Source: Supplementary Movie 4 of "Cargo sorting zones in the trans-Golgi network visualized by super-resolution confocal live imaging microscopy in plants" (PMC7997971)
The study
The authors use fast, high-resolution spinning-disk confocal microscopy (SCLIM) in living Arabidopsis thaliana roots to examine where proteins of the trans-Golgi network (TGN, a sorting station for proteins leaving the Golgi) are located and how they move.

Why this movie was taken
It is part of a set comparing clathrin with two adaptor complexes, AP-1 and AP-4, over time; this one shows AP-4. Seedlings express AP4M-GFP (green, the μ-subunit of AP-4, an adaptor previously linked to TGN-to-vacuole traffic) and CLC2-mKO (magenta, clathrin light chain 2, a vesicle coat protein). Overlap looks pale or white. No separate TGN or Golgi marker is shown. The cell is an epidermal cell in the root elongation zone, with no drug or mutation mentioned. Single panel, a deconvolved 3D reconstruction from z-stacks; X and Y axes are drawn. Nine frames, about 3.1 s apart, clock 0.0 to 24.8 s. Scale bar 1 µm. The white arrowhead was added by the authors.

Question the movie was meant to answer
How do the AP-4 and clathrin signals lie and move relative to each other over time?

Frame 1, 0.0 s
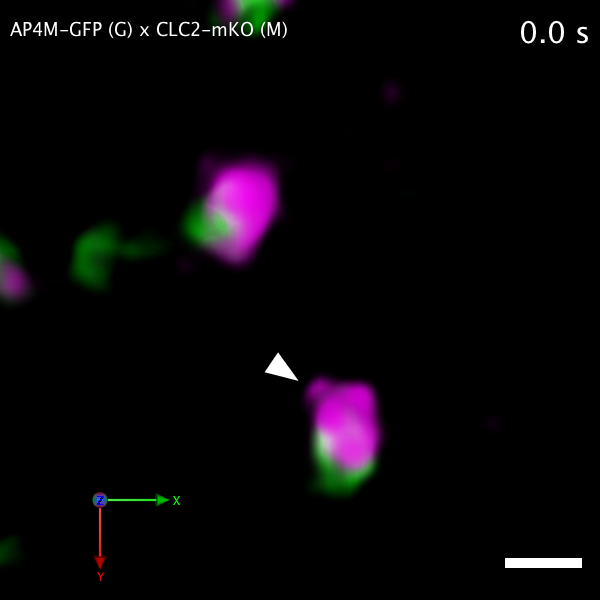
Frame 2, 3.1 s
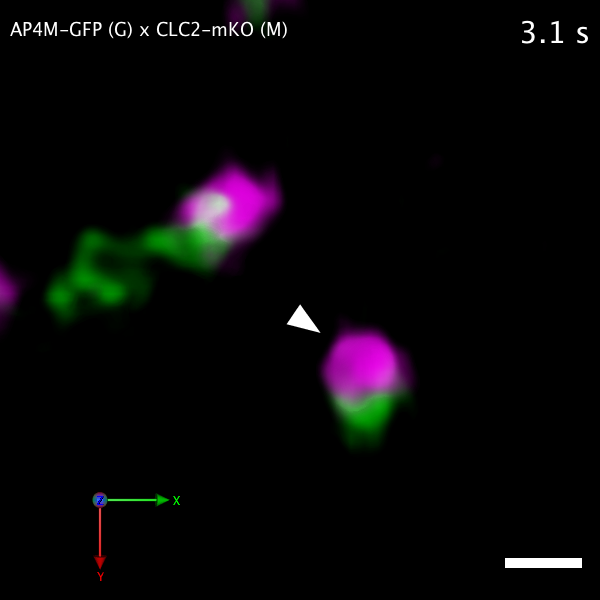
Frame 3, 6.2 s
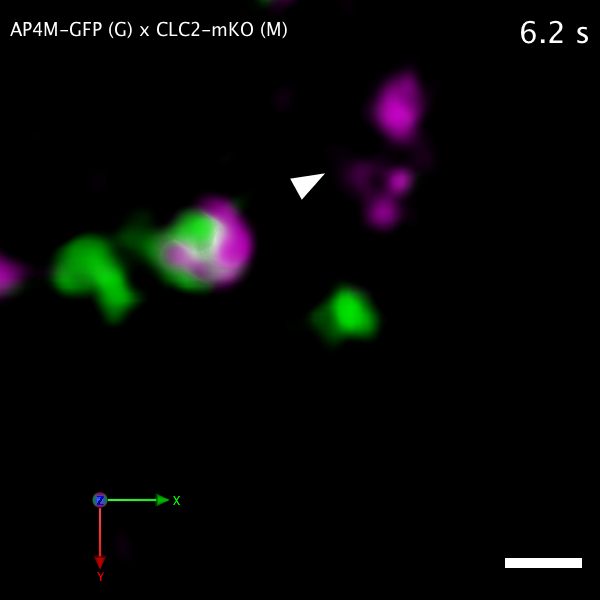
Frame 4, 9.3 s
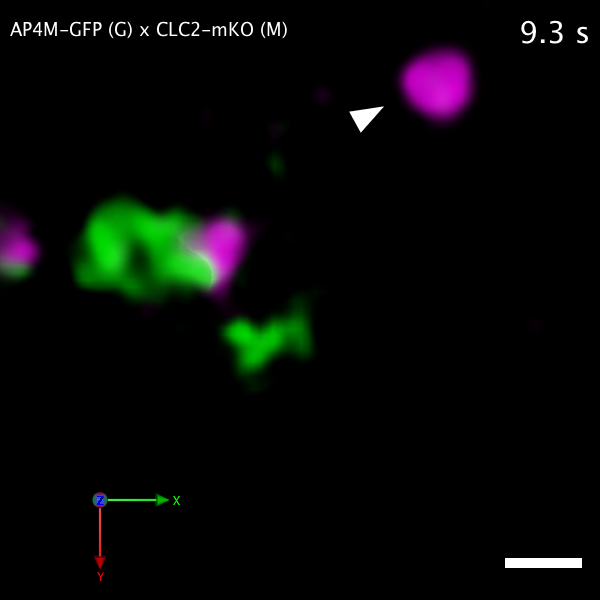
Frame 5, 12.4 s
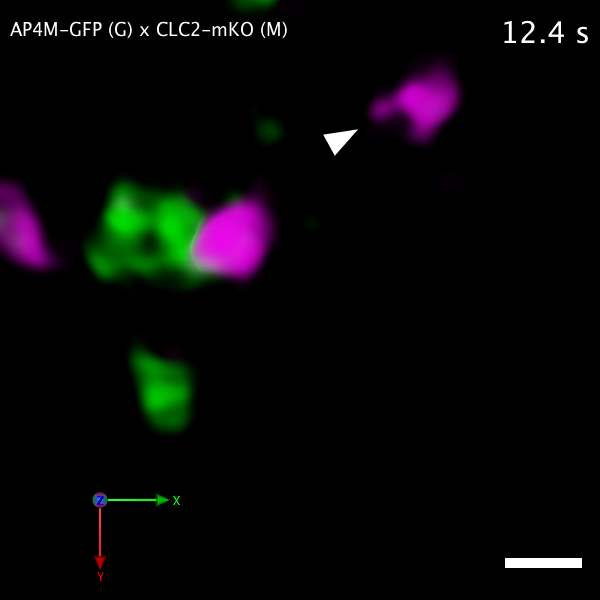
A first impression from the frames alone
AP-4 may clear out of the clathrin zone before the two part, in both compartments. Seen: in the marked compartment AP4M withdraws from the clathrin flank to a rear cap in frame 2, and the zones are apart in frame 3. In the neighbour a broad overlap in frame 7 becomes a fairly straight border in frame 8, then a gap with a thin AP4M arm in frame 9. Inference: the shared order of overlap, sharp border, then gap suggests lateral sorting of the coats before membrane division. This could be a preparatory step that defines the scission site. Rotation could mimic it, and two cases are few. The neighbour also had a sharp border in frame 5 without separating soon after, so a sharp border alone does not predict a split.

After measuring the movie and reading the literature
AP-4 clearing before clathrin leaves: not shown
In two of two compartments the overlap between AP-4 and clathrin shrinks in the flat picture one frame before they part, but equally large falls happen without parting and turning one fixed compartment can produce falls of that size, so a preparatory sorting step is not shown.

The trans-Golgi network in plant root cells carries an AP-4 zone and an AP-1/clathrin zone. The first reader proposed that AP-4 clears out of the clathrin zone shortly before the two part, as a preparatory step. The test this needs, 3D overlap with orientation corrected over many events, cannot be run on these flat renderings. The cause is therefore untested.

What is seen: in 2 of 2 parting events, overlap in projection falls in the frame before. In the marked compartment AP4M lies along the clathrin flank, then forms a rear cap, then is apart; overlap goes from 0.65 to 0.43 to zero while AP4M signal drops only 7%. In the neighbour, overlap goes 0.59, 0.30, 0.03 over frames 7 to 9. That last gap is a single final frame with an AP4M arm still bridging.

Three results speak against a preparatory step. Of five falls of about 0.22 or more, only two are followed by a gap, although one of the other three depends on the measure. The neighbour reached 0.17 in frame 5 and recovered to 0.59 without parting. And one static AP-4/AP-1 compartment, turned in Movie 1, runs from 0.34 to 0.80 with viewing angle alone, a swing larger than either fall. In Movie 3, AP-1 and clathrin stay at 0.77 to 1.00 through fission, so the measure does not fall for every splitting body.

Two results go against my reading. The marked body turns only 16 degrees in plane, with tilt unknown. And several Movie 4 levels (0.17, 0.22, 0.30) lie below the lowest value of the rotation control, so angle explains the size of the falls but not every level. The control is one compartment with AP-1 in place of clathrin. Stretching as clathrin membrane departs would look similar, and centroid distance does rise.

I infer, at about 60%, that two already distinct zones are seen from changing angles and shapes before clathrin leaves. Real lateral sorting gets about 15%.

The paper reports that clathrin moves independently of AP-4, and Fig. 5g shows the same marked frames. It plots intensity, not overlap, and makes no claim about clearing in the passages read. Its 3D correlation between AP-4 and clathrin is already low across 60 TGNs. The nearest other paper, in HeLa cells, has segregated AP-1/clathrin and AP-3 domains with clathrin at fission sites. What is left is the timing idea, which this movie neither shows nor excludes.

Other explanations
1. Real lateral segregation before division: about 15%. For: 2 of 2 parting events show a fall in the frame before, at every threshold tried; AP4M total nearly kept in the marked body. Against: one 3.1 s interval each, 3 of 5 falls without a gap, recovery from 0.17 to 0.59 in the neighbour. No orientation control.

2. Stretching: membrane is already being pulled away, so falling overlap is the start of separation rather than preparation: about 17%. For: centroid distance rises 0.43 to 0.52 µm (marked) and 0.65, 0.91, 1.36 µm (neighbour); the detached piece has moved roughly 2 µm by frame 3. Against: turning also changes projected distance.

3. Separate bodies at different depths, or a pair merely drifting apart: about 8%. For: no membrane marker, z-range only 2-3 µm, an arm still bridging in frame 9. Against: pairs move together for several frames.

Deconvolution or display scaling as sole cause: unlikely, since direction holds across thresholds; rendering may sharpen borders (inference, untested).

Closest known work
PMC7997971 (source, opened): same dissociation, same zones. Left over: the time course of overlap before parting.

PMC11567898 (nearest other, opened in passages): HeLa ARF1 compartments. AP-1/clathrin and AP-3 in segregated nanodomains, clathrin at fission sites, AP-1 loss gives elongated compartments read as a fission defect. Same link of segregated coats to fission; differs in organism, AP-3 not AP-4, and no stepwise clearing in the passages read.

PMC6733968 (opened in passages): STORM in mammalian cells; AP-1 segregated from AP-3 and GGA2; no timing relative to a split in the passages read.

PMC9402974 (abstract opening only): review of sorting in the plant TGN.

Nothing established remains as new; only the untested timing idea.

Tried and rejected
Thresholds 40 to 100: direction unchanged in the two parting events. Loss of AP4M in the marked body: rejected (7% fall). Low overlap as a predictor of splitting: rejected by neighbour frames 5 and 6. The neighbour as an independent second case: weak, since it turns at the same time and parts only in the last frame. Movies 5 and 6 lack AP-4. Calling the fall an artefact outright: withdrawn, because turning of the marked body is not shown and some levels fall below the control's range. Grid lines were removed from Movie 1 by opening; perspective remains, so it gives only the size of the angle effect.

